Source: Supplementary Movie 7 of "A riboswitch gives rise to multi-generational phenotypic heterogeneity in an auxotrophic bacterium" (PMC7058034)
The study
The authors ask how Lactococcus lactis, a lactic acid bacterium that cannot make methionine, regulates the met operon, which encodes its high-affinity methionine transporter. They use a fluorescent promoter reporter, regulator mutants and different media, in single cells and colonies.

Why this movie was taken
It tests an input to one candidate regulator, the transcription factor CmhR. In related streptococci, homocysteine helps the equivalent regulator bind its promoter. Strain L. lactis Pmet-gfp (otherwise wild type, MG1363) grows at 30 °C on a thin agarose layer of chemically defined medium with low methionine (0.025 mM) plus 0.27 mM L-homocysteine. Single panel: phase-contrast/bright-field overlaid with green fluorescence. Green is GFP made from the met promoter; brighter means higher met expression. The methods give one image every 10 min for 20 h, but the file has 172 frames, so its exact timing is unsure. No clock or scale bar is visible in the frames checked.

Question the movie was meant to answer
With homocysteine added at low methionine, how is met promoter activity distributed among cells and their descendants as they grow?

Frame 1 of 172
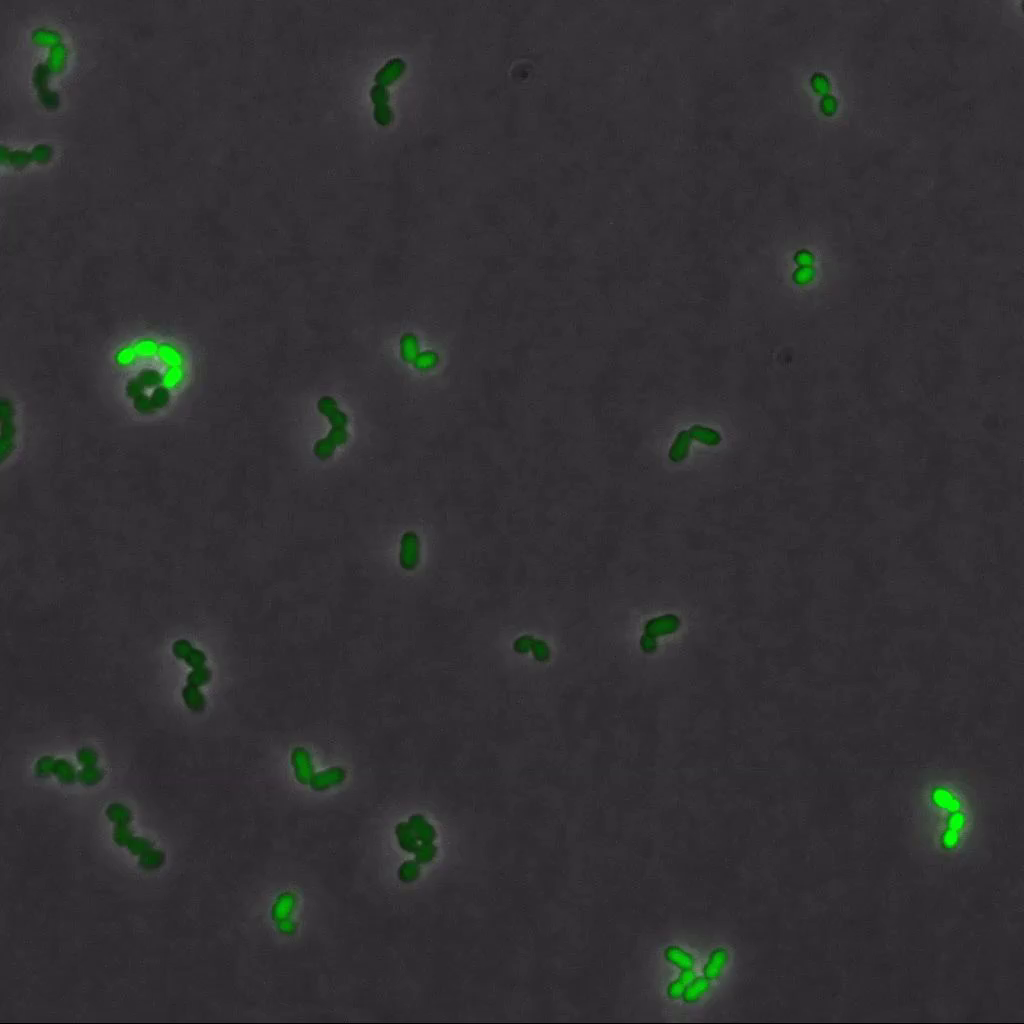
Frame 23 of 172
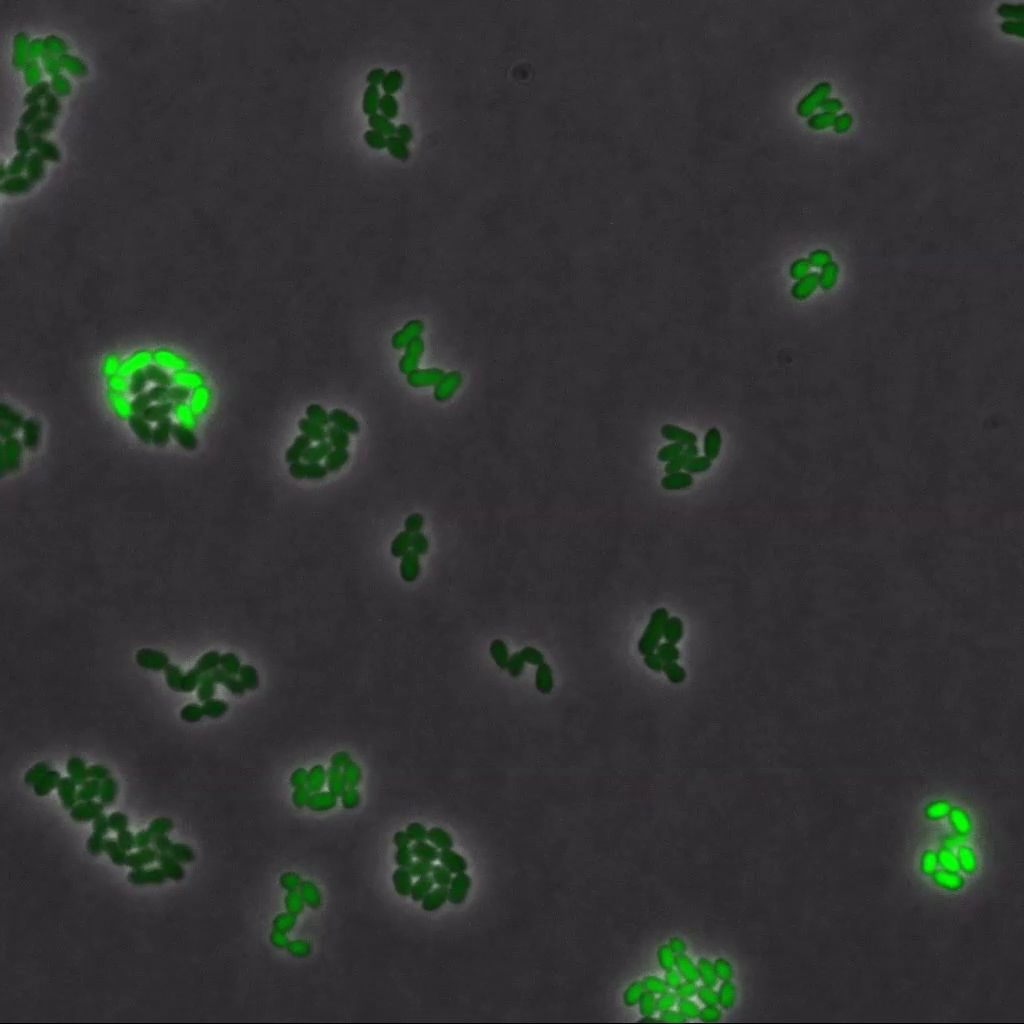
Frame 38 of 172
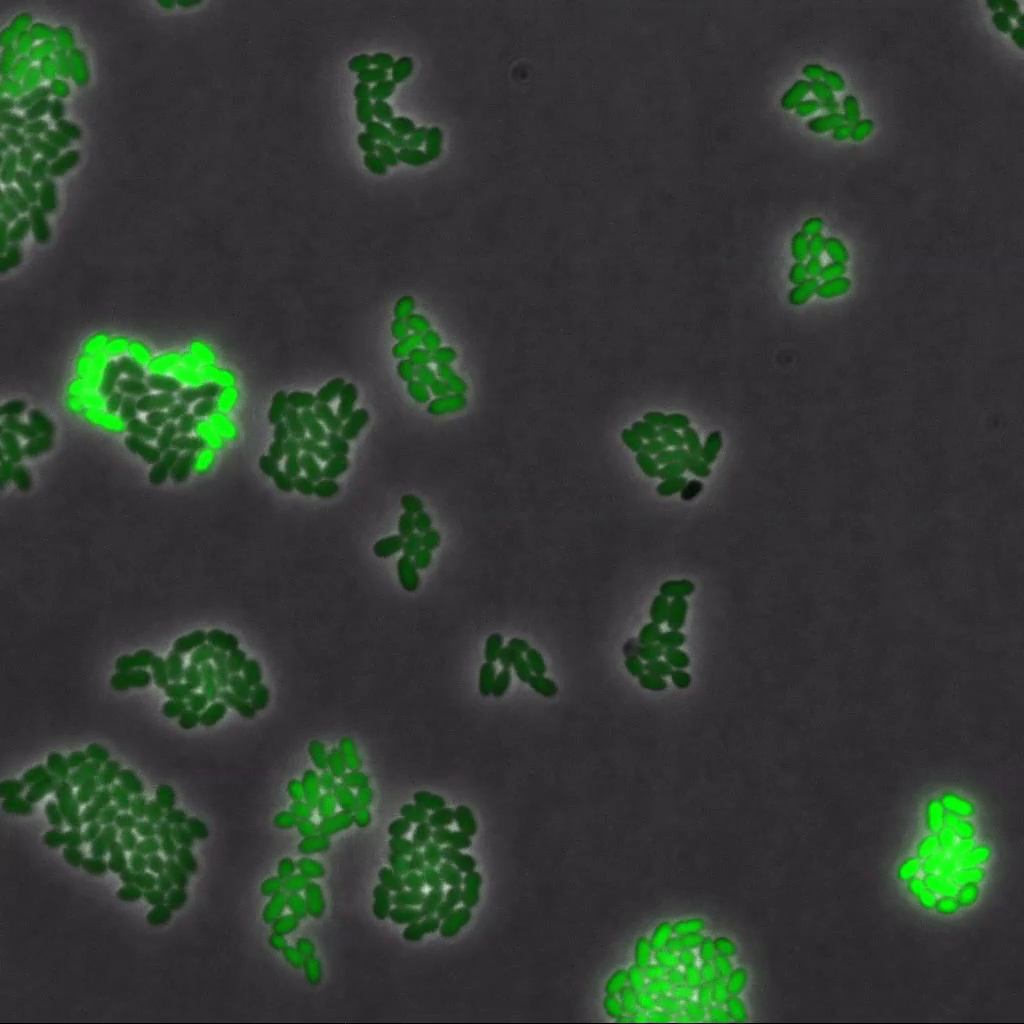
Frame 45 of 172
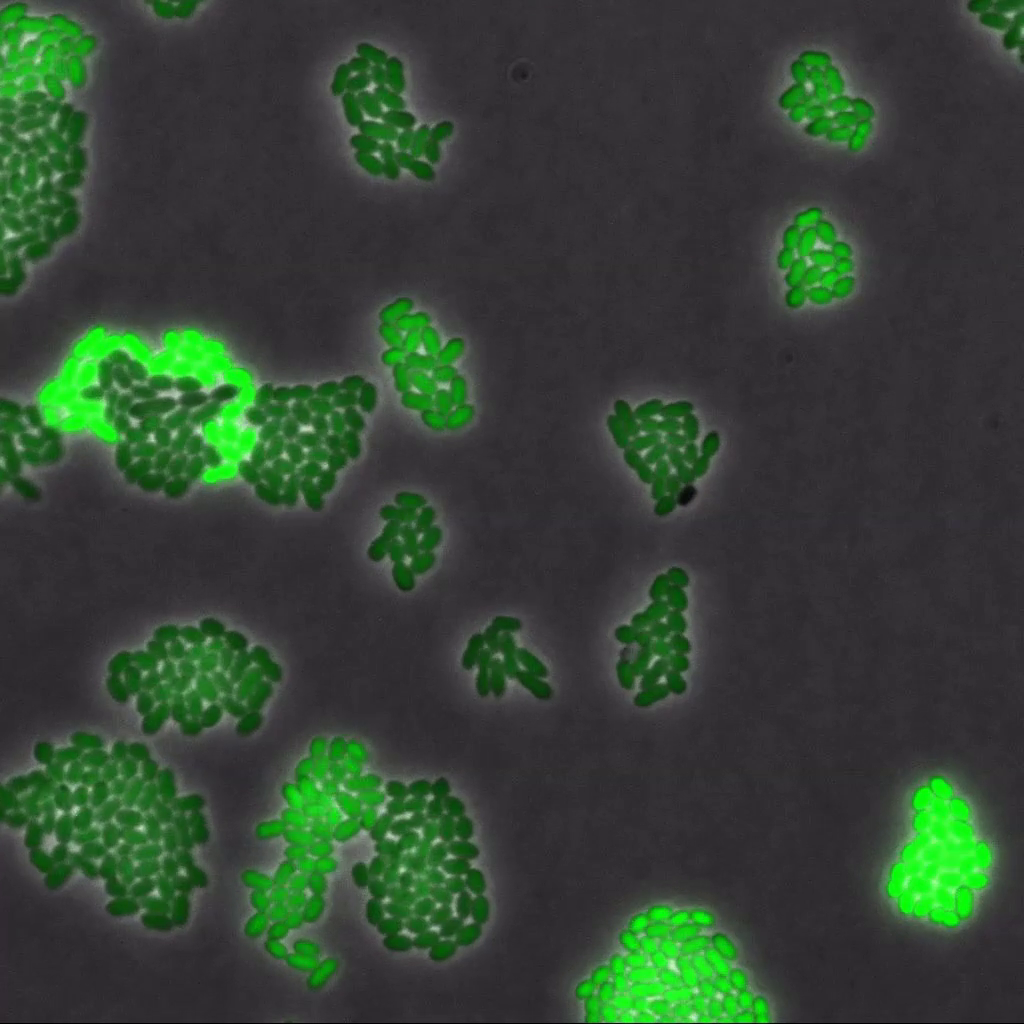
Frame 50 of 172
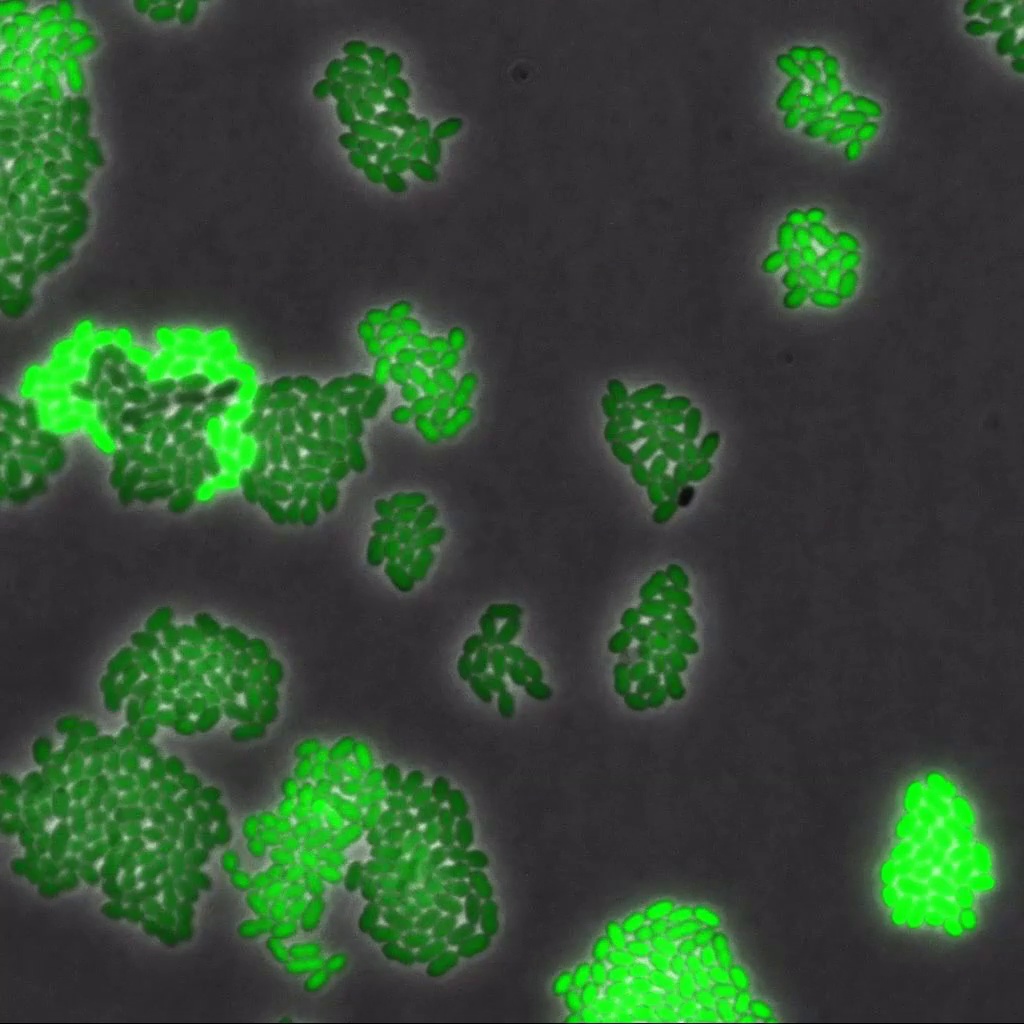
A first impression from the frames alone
Intermediate expression is itself inherited, so the states may be more than on and off. Seen: several founders start between dim and very bright. They dip, recover and keep intermediate levels for several doublings, and their cells look fairly uniform instead of being a mixture of bright and dim. Pure dilution of old GFP would have driven them to the dim level. Inference: expression has several heritable set points or a slowly drifting continuous level, which a simple two-state switch does not predict. An alternative is an on-state still relaxing very slowly toward a common level.

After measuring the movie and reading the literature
Bacteria inherit a middle level of gene expression
In one movie of a bacterium described as holding a methionine-uptake gene either low or high, 5 of 17 measured cell families kept a middle level, about twice the low level, for two to three generations while still making the reporter.

First, what is missing: no test for the number of expression modes on raw intensities, no longer growth at constant methionine, and no reporter copy number. The count of states is therefore open.

Lactococcus lactis in low methionine is described as holding its methionine transporter operon either low or high, each passed on for tens of generations. I followed 17 clean founders. Ten were dim, five near twice dim, one near three times and one bright. All five middle families stayed within 1.6-2.4 times dim to frame 57, with a mean near 1.9-2.0. Their area grew through 2.7-3.0 doublings by frame 45, so dilution alone would have left about 1.15. Their estimated synthesis was about twice dim in five of five (3.4-4.1 against 1.1-2.1). Cells inside were uniform, although early counts are small and one CV measure was trimmed. The observation stands.

Several results cut against the wider reading. The dip and recovery is shared by dim families, so it is field-wide. The five ratios narrow (SD 0.29 to 0.13), but with five founders this is not firm evidence of a set point. Within the near-2x group individual levels are weakly held (ICC 0.42 to 0.17). In Movie 8, ten green families keep rank as a continuum at about 4-10 times dim, with none near twice. In Movie 1, graded families drift upward, including three of three faint ones. So graded inheritance appears in three of three movies measured, while the stable near-2x class appears only in this one.

The best account is that the level in expressing lineages is graded and inherited for a few generations, with partial relaxation. A single broad on state that relaxes slowly is close to this and is not excluded. Duplication of the reporter, which was placed by single crossover, is also untested; the published sequencing table reports mutations and not copy number. No cause was tested.

The paper partly contains this. Its histogram for the same medium has maxima near 1e3, 2e3 and 6e3, its colony values at low methionine are nearly continuous and are divided by a line, and a frame of this movie is printed. The text names two classes. It is the nearest paper and the only one opened; others were seen as abstracts. What is left as new is the lineage measurement.

Limits: display values of unknown gamma, a display ceiling that affects the brightest colonies, and few founders. Movies 2 and 4 were identical at the frames compared.

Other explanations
1. One broad ON state relaxing slowly: p about 0.35, overlapping with the best explanation (a slow version of it). For: narrowing in Movies 7 and 8, upward drift in Movie 1. Against: 0 of 5 Movie 7 near-2x founders approached the bright level in 2.7-3.0 doublings, though bright is clipped.
2. Reporter copy number (tandem repeats of the single-crossover vector): p about 0.15. For: single-crossover integration; levels near 1, 2 and 3x; Supplementary Fig. 5 reports mutations, not copy number. Against: Movie 8 is not in integer steps; drift in Movie 1; regulator and riboswitch mutants lose the heterogeneity. Untested.
3. Dilution of carried-over GFP: p below 0.05; synthesis and flat ratio argue against it.
4. Display scaling, glow or uneven illumination: p about 0.05 for the classes, since adjacent and isolated colonies agree. The shared rise at frames 30-54 may be partly optical, and 2x is in display units of unknown gamma.
5. Averaged mixture of bright and dim cells: p below 0.03; cell spread is too small.

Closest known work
PMC7058034 (the source) is the only paper I opened, and the nearest. Same: strain, inherited expression, homogeneous colonies, a plotted spread of levels. Left as new: per-lineage measurement that middle levels persist with continued synthesis.
Seen as search abstracts only, so leads: PMC10359894 (lineage memory of mar operon expression); PMC12456302 (inherited states in single-founder microcolonies); PMC7375092 (L. lactis sulfur amino-acid biosensors); PMC3181209 (lac permease feedback model). Whether any reports graded inheritance is unchecked.

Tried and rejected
Fixed phase cutoff missed interior cells; replaced by local contrast. The left mixed bright/dim colony was excluded because labels leaked across its border. The narrowing of the five ratios was considered as evidence for a set point and downgraded (five founders, below the 5% cutoff). The falling ratio of the bright colony after frame 40 was set aside as display ceiling. Movies 2 and 4 not counted as replicates. Mixed clusters in Movie 1 not used. A minimum-signal reading near dark cells was not verified as a cell and is not used.

